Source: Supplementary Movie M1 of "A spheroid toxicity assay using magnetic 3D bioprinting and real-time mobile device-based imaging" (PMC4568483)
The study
The authors load cultured cells (3T3 mouse fibroblasts) with magnetic nanoparticles, gather them with a magnet at the bottom of multiwell plates, remove the magnet, and test whether the projected size of the culture over time can serve as a toxicity readout.

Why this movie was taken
It shows the assay as a mobile device films it from below, with the plate lit from above. No fluorescent marker is used; the nanoparticles make the cells brown against the medium. Right: 15 wells, three per row; labels from top to bottom read 31.3, 15.6, 7.8 and 3.9 µM, then control (carrier, 1% DMSO). Left: labels and added graphics, including bars with no printed scale. The text says the compound is all-trans retinoic acid in 3T3 spheroids, but a partly visible title begins "Vasod", so compound, cell type and culture shape are unsure. The paper's plates were imaged every 4 min for 10 h; this movie's timing and scale are not given.

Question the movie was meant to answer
Does the size of the printed cultures change over time, and does compound concentration make a difference?

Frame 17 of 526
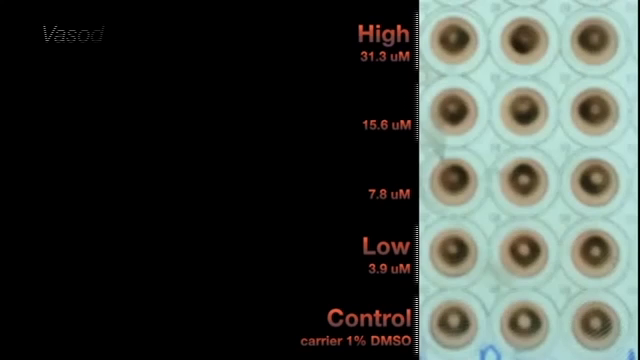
Each well holds a population of cells that carry magnetic nanoparticles and have been pulled together on the well floor by a magnet. Once the magnet is gone, the cells must hold the culture together themselves. In other printed cultures, cells bind neighbours through cadherins and the matrix through integrins, and actomyosin tension pulls the mass inward. Shrinkage therefore reads out adhesion, contractility and survival together. A toxic compound could slow it by weakening or killing cells, and a relaxing drug could slow it by lowering myosin activity without killing any. The partial title "Vasod" makes that second possibility worth keeping open, but the compound and cell type remain unsettled.

The cells are already gathered in all 15 wells, where the nanoparticles form a broad dark zone inside a paler tan margin. Most of these zones enclose a pale centre, which could be the opening of a ring-shaped culture or simply light from above passing through the well and medium. The centre looks clearer in several low-dose and control wells than at the highest dose, but uneven printing or lighting could explain that. The outer dark zones are broadly similar across doses, so this frame serves as a baseline; contraction and a drug effect can be judged only from later change.

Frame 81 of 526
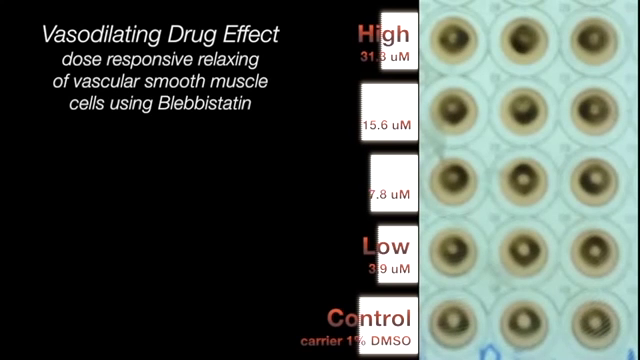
The caption now settles the biology: these are vascular smooth muscle cells exposed to blebbistatin, so retinoic acid and fibroblasts do not apply to this movie. Blebbistatin traps myosin II in a state that binds actin only weakly. The cells should therefore lose the tension that pulls neighbours together, without necessarily dying. In other work it half-inhibits nonmuscle myosin II at 0.5 to 5 µM, but figures for smooth muscle conflict: about 80 µM for the purified myosin (PMC4886532), yet about 5 µM for contraction of rabbit arterial muscle (PMC3189232). These doses should reach the nonmuscle motors; how fully they stop the smooth muscle ones is open.

The cultures themselves show no clear contraction yet: the dark cell zones and their pale centres keep nearly the same outlines at every dose and in the control. The paler margins shift in tone in all wells alike, probably a camera colour adjustment rather than a drug response. The added bars lengthen in every row, most in control and 15.6 µM and least in 31.3 µM. If they plot contraction, the drug rows are not in dose order, and because the tone shift comes at the same time, part of this shared rise may not be contraction at all.

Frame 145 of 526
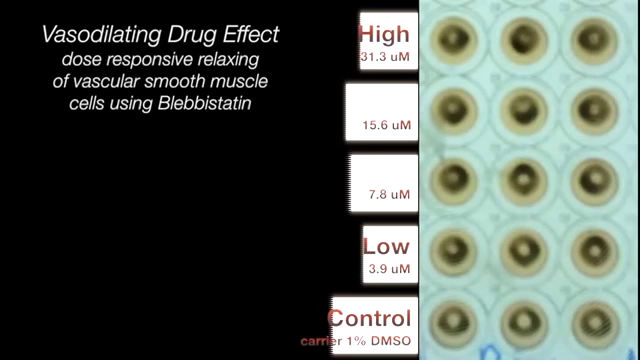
The smooth muscle cells without drug may be starting to pull their cultures inward faster, as expected if their myosin II is free to work on actin, but the wells do not yet show this directly. In all 15 wells the nanoparticle-laden cells keep nearly the same outer boundary, and no pale centre clearly closes, so any shrinkage is too small to separate from unchanged shape by eye.

The support comes from the added bars. All five lengthen, and control, after dipping briefly, moves clearly ahead late in the interval. If they plot contraction, blebbistatin-treated cells are lagging behind carrier-treated ones. Yet the lowest dose now has the shortest bar, below even 31.3 µM, which simple graded myosin inhibition would not predict. Differences in cell number, packing or attachment to the well floor could probably still outweigh dose this early. Slow contraction alone would not distinguish relaxed cells from dying ones.

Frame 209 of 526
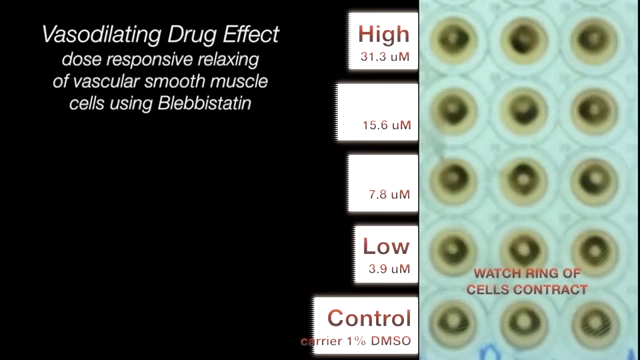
The muscle cells are now identified as forming rings, so the pale centre probably marks the lumen, although light through the well may add to it. In a related assay such rings are printed over ring-shaped magnets (PMC4967891). In a ring, each cell pulls on its neighbours around the circumference, and shared actomyosin tension should narrow the lumen, much as medial muscle narrows a vessel. Blebbistatin should weaken that pull by keeping myosin II off actin.

The carrier-treated cells may just be starting to compact. The area inside the outer edge of their rings falls by about 3 to 4% in all three wells, against 1 to 2% at 3.9 µM and no consistent change at higher doses. This is too little to judge by eye, and no lumen closes; the control lumens open slightly wider, so the cells are thinning the ring wall rather than closing the hole. If the bars plot contraction, carrier-treated cells dip, recover and pull further ahead, while 7.8 µM only fluctuates with little net gain. The 31.3 µM bar has caught up with it, and 3.9 µM remains shortest. The drug bars are therefore not in dose order, and swings of this size may be measurement noise.

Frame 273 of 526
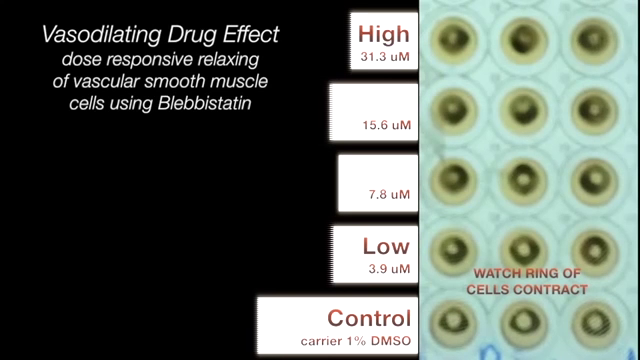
The muscle cells without drug are now tightening their rings, and they do it by thinning the wall. Over this interval the area inside the outer edge falls by about 9 to 12% in each control well while the lumens widen, so the band of cells narrows from both sides and looks crisper. Cells probably draw in on their neighbours locally and clear out of the centre before the ring as a whole starts to close. The 3.9 µM cells do the same more weakly, losing about 4%; 7.8 µM cells lose about 1%, and rings at the two highest doses keep their size.

If the bars plot contraction, they agree in outline. Carrier-treated cells gain by far the most, 3.9 µM comes next and rises from last to nearly level with 15.6 µM, and 31.3 µM gains nothing lasting. The bars at 7.8 and 15.6 µM gain almost equally, within their own fluctuation, so they do not separate those two doses. The ordering fits more myosin II heads being kept off actin as dose rises. The stall at 31.3 µM fits near-complete loss of tension, but cell death could produce the same plateau.

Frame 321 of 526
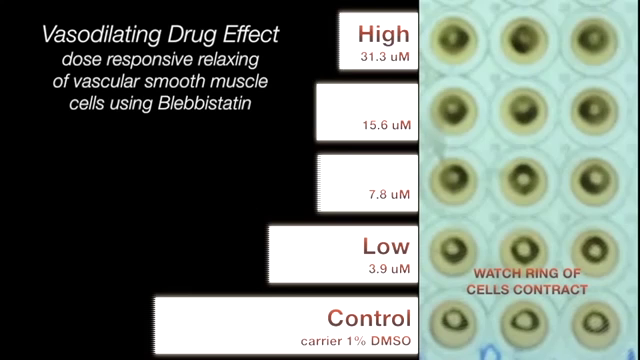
The carrier-treated muscle cells now visibly draw their rings together. The area inside the outer edge falls by about a fifth over this interval and the pale margin outside widens. Their lumens first go on opening, then begin to narrow near the end, and in places are out of round. The wall thinning seen earlier is therefore giving way to closure of the whole ring, with tension probably uneven around it.

The 3.9 µM cells follow in the same manner: their outer area falls by about 10 to 13% while their lumens are still widening, so they are where the control cells were one interval earlier. Rings at 7.8 µM shrink only 1 to 2%, and those at 31.3 µM keep their size.

If the bars plot contraction, control cells gain steadily throughout and 3.9 µM cells speed up toward the end, leaving the higher doses well behind, with 7.8 and 15.6 µM almost equal. Blebbistatin's half-inhibition of nonmuscle myosin II lies at 0.5 to 5 µM in other work (PMC4886532), so at 3.9 µM many motors could still pull. The 31.3 µM bar rises early after a dip and then holds, but with no matching change in the rings this may be measurement noise; cell death remains untested.

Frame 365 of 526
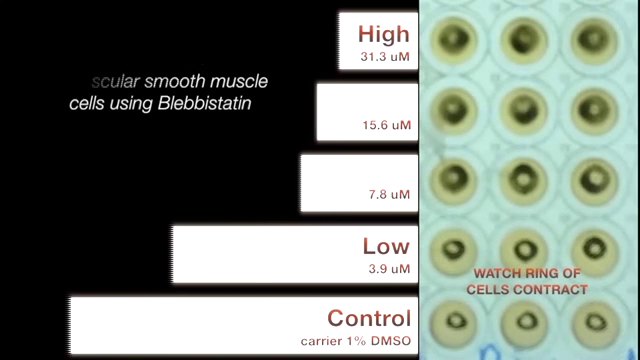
The carrier-treated muscle cells are now clearly closing their rings: the area inside the outer edge falls by more than a third and the lumens to about half, leaving a wider pale margin of empty well floor. The wall thinning has therefore progressed to narrowing of the lumen, as expected when cells pull on one another around the circumference.

The 3.9 µM cells now turn the same corner: their lumens stop widening and begin to close, and their rings reach a given fractional shrinkage about 24 to 32 frames after control. If the bars plot contraction, these cells now gain slightly more than control, so gains no longer fall strictly with dose. This dose seems to delay contraction rather than block it: enough uninhibited myosin II probably remains to build tension slowly, although fading drug activity, including light inactivation, could also release the cells. Their active pull argues against widespread death at 3.9 µM.

The 7.8 µM bar gains modestly, mostly late, and these rings respond too: their outer edge stays broad, but their lumens clear and widen, the same first step control took. The 15.6 and 31.3 µM bars make no net gain and their rings stay broad. Inhibition therefore looks steep between 3.9 and 15.6 µM, but viability at high dose remains untested.

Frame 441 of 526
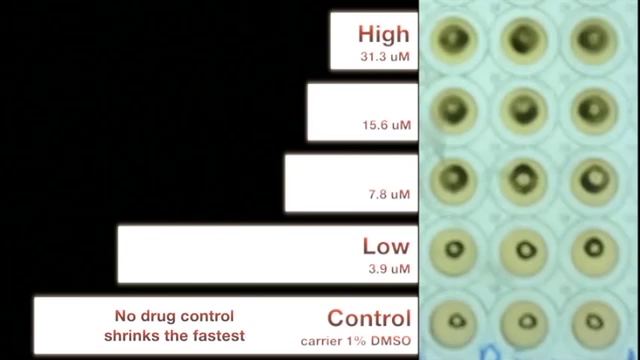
Carrier-treated and 3.9 µM muscle cells both go on closing their rings, so partial myosin II inhibition seems to slow ring closure rather than prevent it. In both groups the area inside the outer edge falls by about another quarter, and in control the lumens halve again. The 3.9 µM rings end smaller and rounder, still somewhat larger than control. If the bars plot contraction, 3.9 µM gains about half as much again as control, but those cells start from larger rings and the proportional shrinkage is alike. "Shrinks the fastest" therefore fits the whole run rather than this late phase, and nothing here shows the control rings held back by crowding.

At 7.8 µM the cells keep broad rings, but their lumens are wider and their walls thinner than before, as in the opening phase of control contraction, so they are pulling weakly or late rather than not at all. At 31.3 µM the rings keep their size; the 15.6 and 31.3 µM bars creep up equally, partly in a jump at the very end, so the creep is poor evidence of contraction. Cell death remains untested.

All these changes come in the first half of the interval; then every ring and bar stops together. That is probably a held final image, not a biological plateau.

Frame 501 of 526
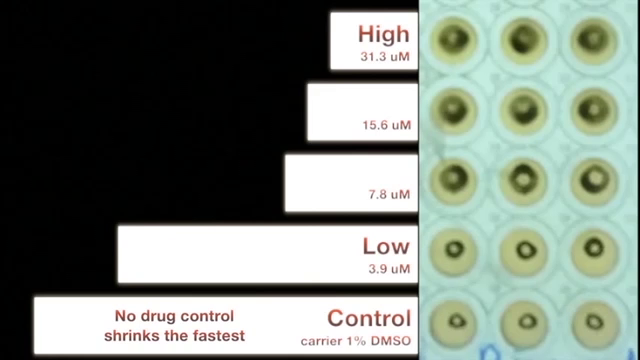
The muscle cells show no further change at any dose: every ring, lumen and bar stays as it was, which supports the earlier reading of a held final image. The stillness therefore does not show that contraction had finished, and it leaves open whether the 3.9 µM cells would have caught up with control, or whether 7.8 µM cells would have gone on to close their rings.

The end state does answer the movie's question. Carrier-treated cells have pulled into the smallest rings, 3.9 µM cells into slightly larger ones, and cells at 7.8 µM and above still form broad, dark bands, so ring size depends on blebbistatin dose, with the sharpest step between 3.9 and 7.8 µM. Loss of myosin II tension is the likeliest cause. Size alone cannot separate relaxed cells from dying ones at the high doses. In a closely related ring assay, blebbistatin slowed contraction of vascular smooth muscle rings without lowering viability (PMC4967891), which favours relaxation; washing out the drug here, alongside a viability stain, would test it.

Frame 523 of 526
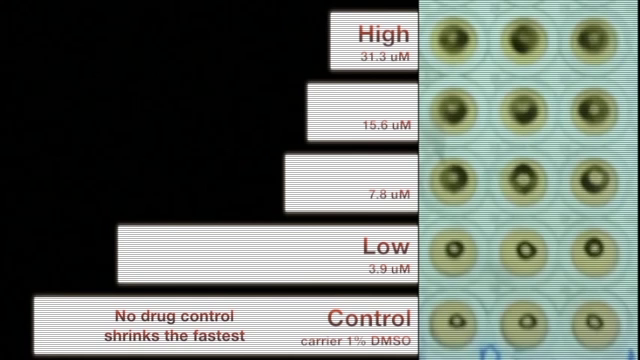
The muscle cells show no further change at any dose: every ring, lumen and bar keeps its size, and the fine stripes and dimming cross wells and graphics alike, so they come from the video ending rather than from the cells. This adds nothing about whether contraction had finished.

One refinement to the previous note: the three broad-ring doses are not equivalent. The 7.8 µM cells end with open lumens and outer areas about 6 to 13% below their early size, whereas the 31.3 µM rings have hardly changed and the 15.6 µM rings lie between, unevenly. So the step in closure between 3.9 and 7.8 µM may be largely one of timing, with 7.8 µM cells only in the early, wall-thinning stage when the record ends. The similarity of the top two doses need not mean that myosin II is fully inhibited: in other work blebbistatin dissolves only to about 7 to 20 µM and can precipitate above that (PMC4886532), so 31.3 µM may deliver little more free drug than 15.6 µM. Even the control rings keep an open lumen, so closure is incomplete when the record ends.

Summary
Vascular smooth muscle cells carrying magnetic nanoparticles were printed into rings, which should close when myosin II pulls on actin and adhesions pass that tension from cell to cell. Blebbistatin should weaken this pull by holding myosin II in a state that binds actin only weakly.

Until about frame 145, rings at all doses kept similar outlines. Carrier-treated cells then thinned the ring wall: by frame 273 the area inside the outer edge had fallen 11 to 15% while the lumens widened. Their lumens began to close around frame 300, and by frame 365 ring and lumen were both shrinking fast. Cells at 3.9 µM went through the same sequence about 24 to 32 frames later and formed small, rounded rings. Cells at 7.8 µM thinned their walls and opened their lumens but did not close; 31.3 µM rings kept their size.

Every ring and bar stopped together at about frame 402, probably because the final image was held, so the endpoint of contraction is unknown. Real elapsed time is not given.

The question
Yes on both counts. Between frames 145 and 441, the area inside the ring's outer edge falls by about two thirds in control, by 55 to 60% at 3.9 µM, by 6 to 13% at 7.8 µM, unevenly at 15.6 µM (3 to 18%, the largest value probably inflated by uneven darkness in one well), and not measurably at 31.3 µM. Frames 321 and 441 show the delay and the final difference best.

Two limits apply. The bars follow ring area closely in control and at 3.9 µM, but at 31.3 µM they grow without any change in the rings, so small bar gains are poor evidence. The centres were also clearer in control than at high dose from the first frames, so printing, or contraction before filming, may contribute. Lost myosin II tension is the likeliest cause. Size alone cannot exclude cell death, although in a closely related assay blebbistatin slowed such rings without lowering viability (PMC4967891).

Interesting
First, control and 3.9 µM lumens widened before they closed. Cells may compact locally and clear the centre before tension around the ring overcomes its stiffness. I am confident of the sequence, less of its cause. Tracking single labelled cells at the inner edge would show whether they move outward.

Second, rings closed at 3.9 µM but not at 7.8 µM, where only the wall-thinning stage appeared. This could be a tension threshold or simply a longer delay, and the held image hides which. A longer recording with doses between 3.9 and 15.6 µM, viability stains and drug washout would decide. Above about 10 µM, limited blebbistatin solubility (PMC4886532) may blur the doses.

Third, 3.9 µM rings contracted late but then at a similar proportional rate to control. Slow tension build-up or fading drug could explain this; blebbistatin is degraded by blue light in other work (PMC4886532). I am confident of the delay, unsure of its cause. Re-dosing, filtering out blue light, or a photostable analogue would help.

